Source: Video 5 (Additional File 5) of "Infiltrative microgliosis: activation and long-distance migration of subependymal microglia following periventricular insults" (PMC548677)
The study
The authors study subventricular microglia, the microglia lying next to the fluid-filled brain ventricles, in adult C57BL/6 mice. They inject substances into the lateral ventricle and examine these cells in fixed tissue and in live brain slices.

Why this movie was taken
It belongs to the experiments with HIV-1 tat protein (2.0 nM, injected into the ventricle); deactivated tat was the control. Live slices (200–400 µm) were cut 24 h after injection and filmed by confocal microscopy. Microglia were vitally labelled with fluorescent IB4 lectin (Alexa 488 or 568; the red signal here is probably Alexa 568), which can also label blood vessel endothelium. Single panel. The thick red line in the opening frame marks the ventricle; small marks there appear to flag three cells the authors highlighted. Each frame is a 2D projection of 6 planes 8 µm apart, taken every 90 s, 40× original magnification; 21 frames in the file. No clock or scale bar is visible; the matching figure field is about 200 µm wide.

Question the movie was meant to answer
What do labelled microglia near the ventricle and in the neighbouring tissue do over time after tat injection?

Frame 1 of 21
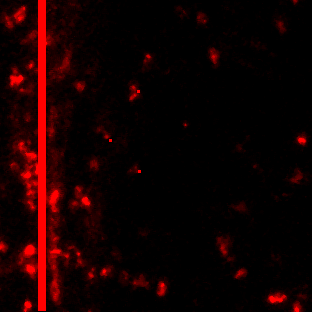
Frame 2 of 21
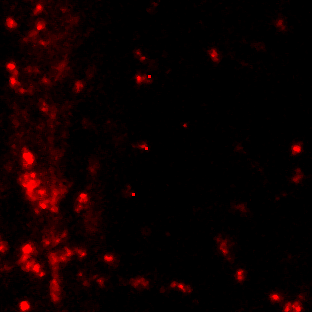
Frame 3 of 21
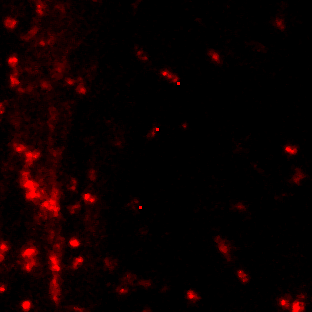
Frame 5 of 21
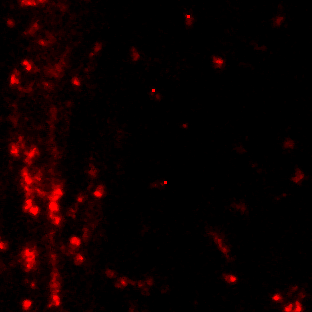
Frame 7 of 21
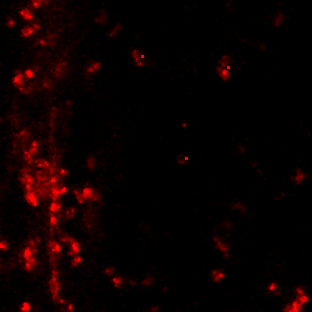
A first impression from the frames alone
A deep microglial cell swings back and forth around an anchored neighbour instead of migrating away. Seen: this cell holds near one position in frames 1-3. It then swings about 14 µm toward the ventricle by frames 6-9, returns close to its starting distance by frames 16-18, and approaches its elongated neighbour in frames 19-21. Apart from one or two larger steps, it moves only about 1-4 µm per frame. The notes treat it as anchored or report isolated shifts. Known: microglial bodies in other slices have been reported at about 0.1-1.5 µm/min, so most of this cell's steps are plausible for microglia, unlike the flagged runners' steps. Inference: there may be three motility classes (anchored, slow confined patrol and fast running), with the patrol tethered to a neighbour or vessel. This in-field slow cell also argues against a simple frame-interval or scale error, which would have to rescale every cell equally.

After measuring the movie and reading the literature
One brain immune cell wanders but stays local
In one movie, one labelled cell deep in the slice drifts back and forth over about 15 µm beside a nearly still labelled structure while three flagged cells travel more than 50 µm, but a single 30-minute track cannot show that anything holds it there.

Far from the ventricle wall, a compact IB4-labelled body lies just beyond one end of a bar-shaped labelled structure. The first reader saw it swing and return, and it does. I followed this one cell through 21 of 21 frames with steady area and brightness. It shifts about 15 µm toward the ventricle by frames 7-9, is within 2 µm of its start at frames 16-17, then closes to 12.6 µm from the neighbour by frame 21. The neighbour moves about half a micrometre per frame, so this is not drift. Mean speed is 116 µm/h; the three flagged cells average 400-710. Seven of 20 steps are larger than described, and the cell covers an arc of about 70 degrees on one side, so 'around' its neighbour is too strong. Doubling back is not unique: one of the other nine usable deep tracks also does it.

What holds the cell, if anything, is untested. Compared with shuffled walks keeping its turning habit, its confinement is not significant (P = 0.07-0.13), and the steadiness of its distance to the neighbour is borderline (P = 0.065). These tests are weak: simulated cells truly confined to 6-10 µm were recognised only 22-55% of the time. The flattening mean squared displacement is what confinement would give, while signal between the bodies is faint and inconsistent. I prefer ordinary wandering because it needs nothing extra, at about 65%.

Three motility classes are not supported: this cell lies among intermediate speeds, and mixture fits do not separate one from two classes or favour three. Nor does a slow cell exclude a timing or scale error, which would rescale every cell; the scale itself is uncertain by up to 1.75-fold.

Video 3 contains one similar stay-at-home body among movers, weak support at best. The control has too few labelled microglia to test.

The paper says nearly all cells were motile and many locomotory; Figure 5B shows only three migrants in a cropped field that excludes this cell. The nearest work I opened describes low-mobility reactive microglia in prion slices that wobble locally or oscillate between neurons, beside high-mobility ones. What remains new is a single tat example without a shown target. Original z-stacks, longer tracks of many cells, and vessel and neuron labels would decide whether anything keeps the cell in place.

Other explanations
1. True confinement or a tether to the neighbour, an unlabelled vessel or another target, about 23%. For: MSD plateau; tether P = 0.065; the distance SD is at the bottom of 36 phantom anchors (3.05-5.38); gap signal slightly above the expected sum of the two bodies in many frames. Against: a phantom anchor did as well; the distance still ranges over 10.7 µm; the gap excess is a few grey levels, is absent in frames 2, 6-10 and lies along the neighbour's long axis; the cell is moving away from its earlier range at frame 21.
2. Different cells in turn, or movement in z hidden by the projection of 6 planes, about 10%. For: 6-7 µm steps into frames 5 and 6; another cell passes at frames 12-18, coming within about 15 µm. Against: at frame 6 the body is stretched along its direction of travel, signal stays steady, and the passer-by remains separately resolved. Depth movement cannot be tested without z-stacks.
3. Drift, repeated frames or annotation, about 2%. Against: still neighbour, all frames differ, no marker on this cell.
Separate question: the elongated neighbour may be IB4-positive vessel rather than a cell. Static and bar-shaped (for); outline changes in frames 18-21 (against). Unresolved.

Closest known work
Nearest: PMC12782555 (passages opened). In acute slices from prion-infected mice, low-mobility reactive microglia stay confined with wobbling movements, some oscillating between two or three neuronal somas, beside high-mobility cells. Same: slow local back-and-forth beside fast movers. Differs: prion disease, 3 h, labelled neurons, many cells; here tat, 30 min, one cell, unlabelled surroundings. Left as new: only a tat example, with no shown target.
PMC13365027 (passages opened): aged mice; clusters with short-range soma displacement and long-distance migration.
PMC3082564 (passages opened): rat slice cultures; moving microglia mix many small local steps with occasional long ones, described as Lévy flights. Favours ordinary wandering.
PMC10629543 (search opening only): about 5% of adult cortical microglia mobile in vivo.
PMC8421408 (search opening only): commentary on microglia kept at capillary walls.

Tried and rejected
- Confinement against random-walk nulls: not significant, but power only 22-55% for radii of 10-6 µm.
- Same nulls on the 10 linked deep tracks: the other returning cell gave MSD P = 0.04 and a mostly still object gave spread P < 0.01, unremarkable among 30 comparisons apart from the latter, which includes a linking jump of 6.6 µm. The three flagged cells were not confined (P = 0.58-0.94).
- Tether: phantom anchors direction-dependent; walk null P = 0.065.
- Process bridge: first control ignored the neighbour's elongated tip; the mask-based version left a weak, inconsistent excess.
- Three classes: BIC does not prefer them; only 19 tracks of mixed quality.
- Slow cell as evidence against a time or scale error: rejected, since a common factor rescales fast and slow alike. Scale is uncertain: the legend gives about 200 µm, but half of Video 3's 700 µm gives 350 µm at equal zoom, and cell cores measure 4.3 µm here against about 9.8 µm in coarse Video 3. Speeds could be up to 1.75 times higher.
- Return tracks in Videos 1-4: limited by swaps and jitter.

